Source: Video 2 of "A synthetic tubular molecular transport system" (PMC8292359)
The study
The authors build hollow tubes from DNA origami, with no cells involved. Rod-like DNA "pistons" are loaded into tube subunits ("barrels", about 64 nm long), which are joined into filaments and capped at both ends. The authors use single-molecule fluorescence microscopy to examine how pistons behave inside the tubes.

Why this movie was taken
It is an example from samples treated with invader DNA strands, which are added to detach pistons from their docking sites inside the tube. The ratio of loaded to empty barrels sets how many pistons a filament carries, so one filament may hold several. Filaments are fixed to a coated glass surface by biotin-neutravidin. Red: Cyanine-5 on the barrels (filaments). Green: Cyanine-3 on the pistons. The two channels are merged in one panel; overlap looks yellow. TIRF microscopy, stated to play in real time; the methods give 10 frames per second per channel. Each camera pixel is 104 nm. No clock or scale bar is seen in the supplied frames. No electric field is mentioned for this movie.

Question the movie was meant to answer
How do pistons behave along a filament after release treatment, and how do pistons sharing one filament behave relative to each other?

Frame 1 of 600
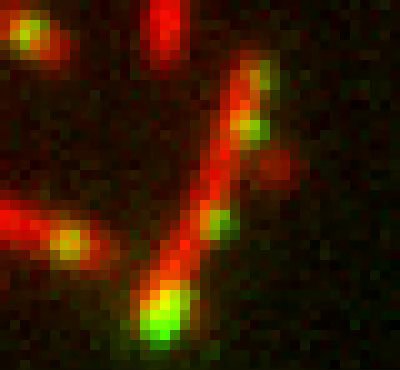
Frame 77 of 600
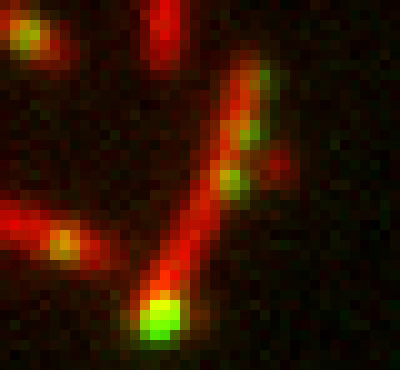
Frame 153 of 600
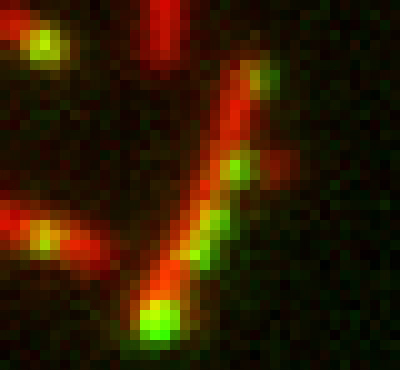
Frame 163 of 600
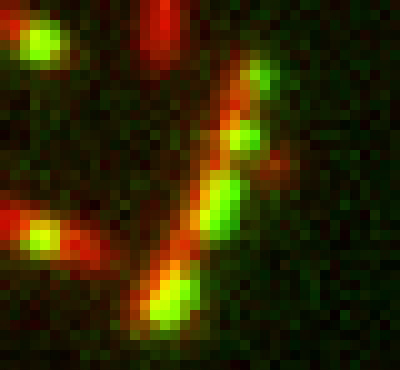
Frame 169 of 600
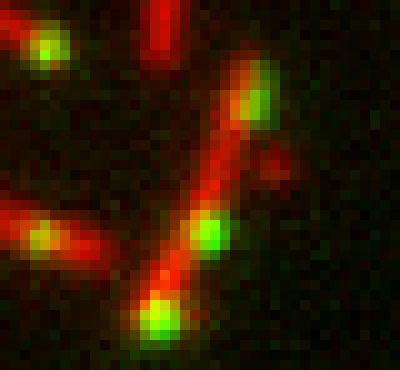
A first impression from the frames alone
A mobile piston turns back well short of its tube's visible end and seems caged within about 0.5 µm. Across the contact-sheet frames the piston shuttles over roughly half a micrometre. It repeatedly reaches the same turning point on the side of the visible end (frames 1, 35, 69, 188, 225, 274, 301, 359, 377, 595) and never enters the last stretch of barrels, about 0.4 µm by eye. On the other side it also stops repeatedly at about one place (137, 206, 240, 393, 487, 547), although the barrels continue to the image edge. A piston diffusing for 60 s should explore more of an open bore. Possible barriers are a damaged or misjoined barrel, a cap strand built in internally, two filaments lying end to end, or unlabelled pistons that are stuck. The notes describe this motion but not its limits. Channel misalignment and finite piston length shorten the unexplained gap but probably do not remove it.

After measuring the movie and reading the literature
Piston caged by roadblocks inside a DNA tube
In one glowing DNA tube the moving rod turned back about half a micrometre before the tube's visible end in all 600 frames, most likely because of a faulty tube joint, a kind of roadblock that the authors already describe.

The tubes are chains of 64 nm DNA barrels, capped at both ends, in which a ~40 nm rod slides after release. The first reader noticed that the single piston in the left-hand filament turns back before the visible end.

What could not be tested comes first: the cause. There is no electron micrograph of this filament, the record lasts 60 s, and the crop could not be found in the full-field Movie 1.

What is seen is firm. In 600 of 600 frames the piston keeps within 0.57 µm. It made 48 visits to its right-hand limit and 68 to its left, and was never nearer the red end than 550 nm; the neighbouring upper-left piston was nearer than that in 318 frames. A free walk without an inner wall almost never behaves so (0-1 of 1000 simulations), though that test ignores traps.

The two colour channels are displaced by about 1.5 pixels. Three filaments of different direction give one consistent shift, and correcting it enlarges the gap, from 0.43 to about 0.6 µm. Allowing for the roughly 0.16-0.19 µm that the control piston also leaves, about 0.4 µm is unexplained by piston or cap. The left limit is internal too, since the red tube runs on past the picture edge.

Among 4 other movies, one repeats it clearly: in Movie 3 no piston passes the right-hand limit in 600 frames, despite 59 visits, while red continues to about 3.3 µm; a crossing filament there leaves some doubt. Its opposite limit was passed for 49 frames. Movie 4's piston gets close to both ends. Movie 5 is inconclusive, and the Movie 1 count (16 of 24, or 6 of 10 cleaner cases) includes impossible values and cannot give a frequency.

The likeliest cause is a faulty barrel junction on each side (about 75%, inferred). Dark stuck pistons or tubes lying end to end remain possible. The paper's own traces show pistons held in a sub-interval for minutes and then moving on, so 'never passes' should read 'did not pass in this minute'.

None of this is new in kind. The paper (PMC8292359) attributes sticking to localized roadblocks, equates confinement length with the distance between major roadblocks, and shows the defects in Supplementary Figure 14. What remains is a single measured example, set against the visible tube end. The finding is real, ordinary and already explained in outline by the authors.

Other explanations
1. Channel misalignment: rejected (<3%); correction widens the gap, and the same correction leaves the control piston near its end.
2. Piston length or cap: rejected as sufficient (<3%); piston ~40 nm, caps 32-42 nm, against ~400 nm excess.
3. Dark (unlabelled or bleached) stuck piston as plug: possible (~12%); pistons carry 8 Cy3 dyes, no green spot beyond the right limit, and two plugs would be needed. Not tested directly.
4. Two tubes end to end by chance: ~8%; axis straight and red unbroken through the turning point, but a gap below the ~0.2 µm blur would not show. A true head-to-head junction counts under the best explanation.
5. Adhesive trap without blockage: disfavoured, since all 48 releases go to one side, not excluded.
6. Too little time: rejected for a trap-free bore; MSD plateaus within seconds.

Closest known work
PMC8292359 (opened; the source): same phenomenon and explanation in general form. What is left as new is only one measured example and its comparison with the visible tube end. PMC8429550 (opened, keyword search without match): highlight of the same paper. PMC4980458 (opened, keyword passages): DNA origami rings on axles up to 355 nm; diffusive motion not observable owing to adsorption, so no comparable cage. PMC7513090 (not opened, abstract only): theory of single-file cages made by neighbours, not by track defects. Five searches found no other work on pistons blocked inside DNA tubes.

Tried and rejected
Registration as the cause: gap grows. Finding this crop in Movie 1: no match, best correlation 0.66. First Movie 1 pass: threshold failed, 1 filament; second pass 24 pistons, unreliable. Dark seam or kink at the left filament's turning point: none seen at this resolution. Movie 3 brightest-spot track mixes pistons, replaced by kymograph and signal counts; its red axis bends smoothly by ~0.7 px over the filament and its far end meets a crossing filament, so a second tube there is not excluded. Movie 5: 1.15 µm range on a fitted 1.61 µm, shift unknown, red uneven; not counted.

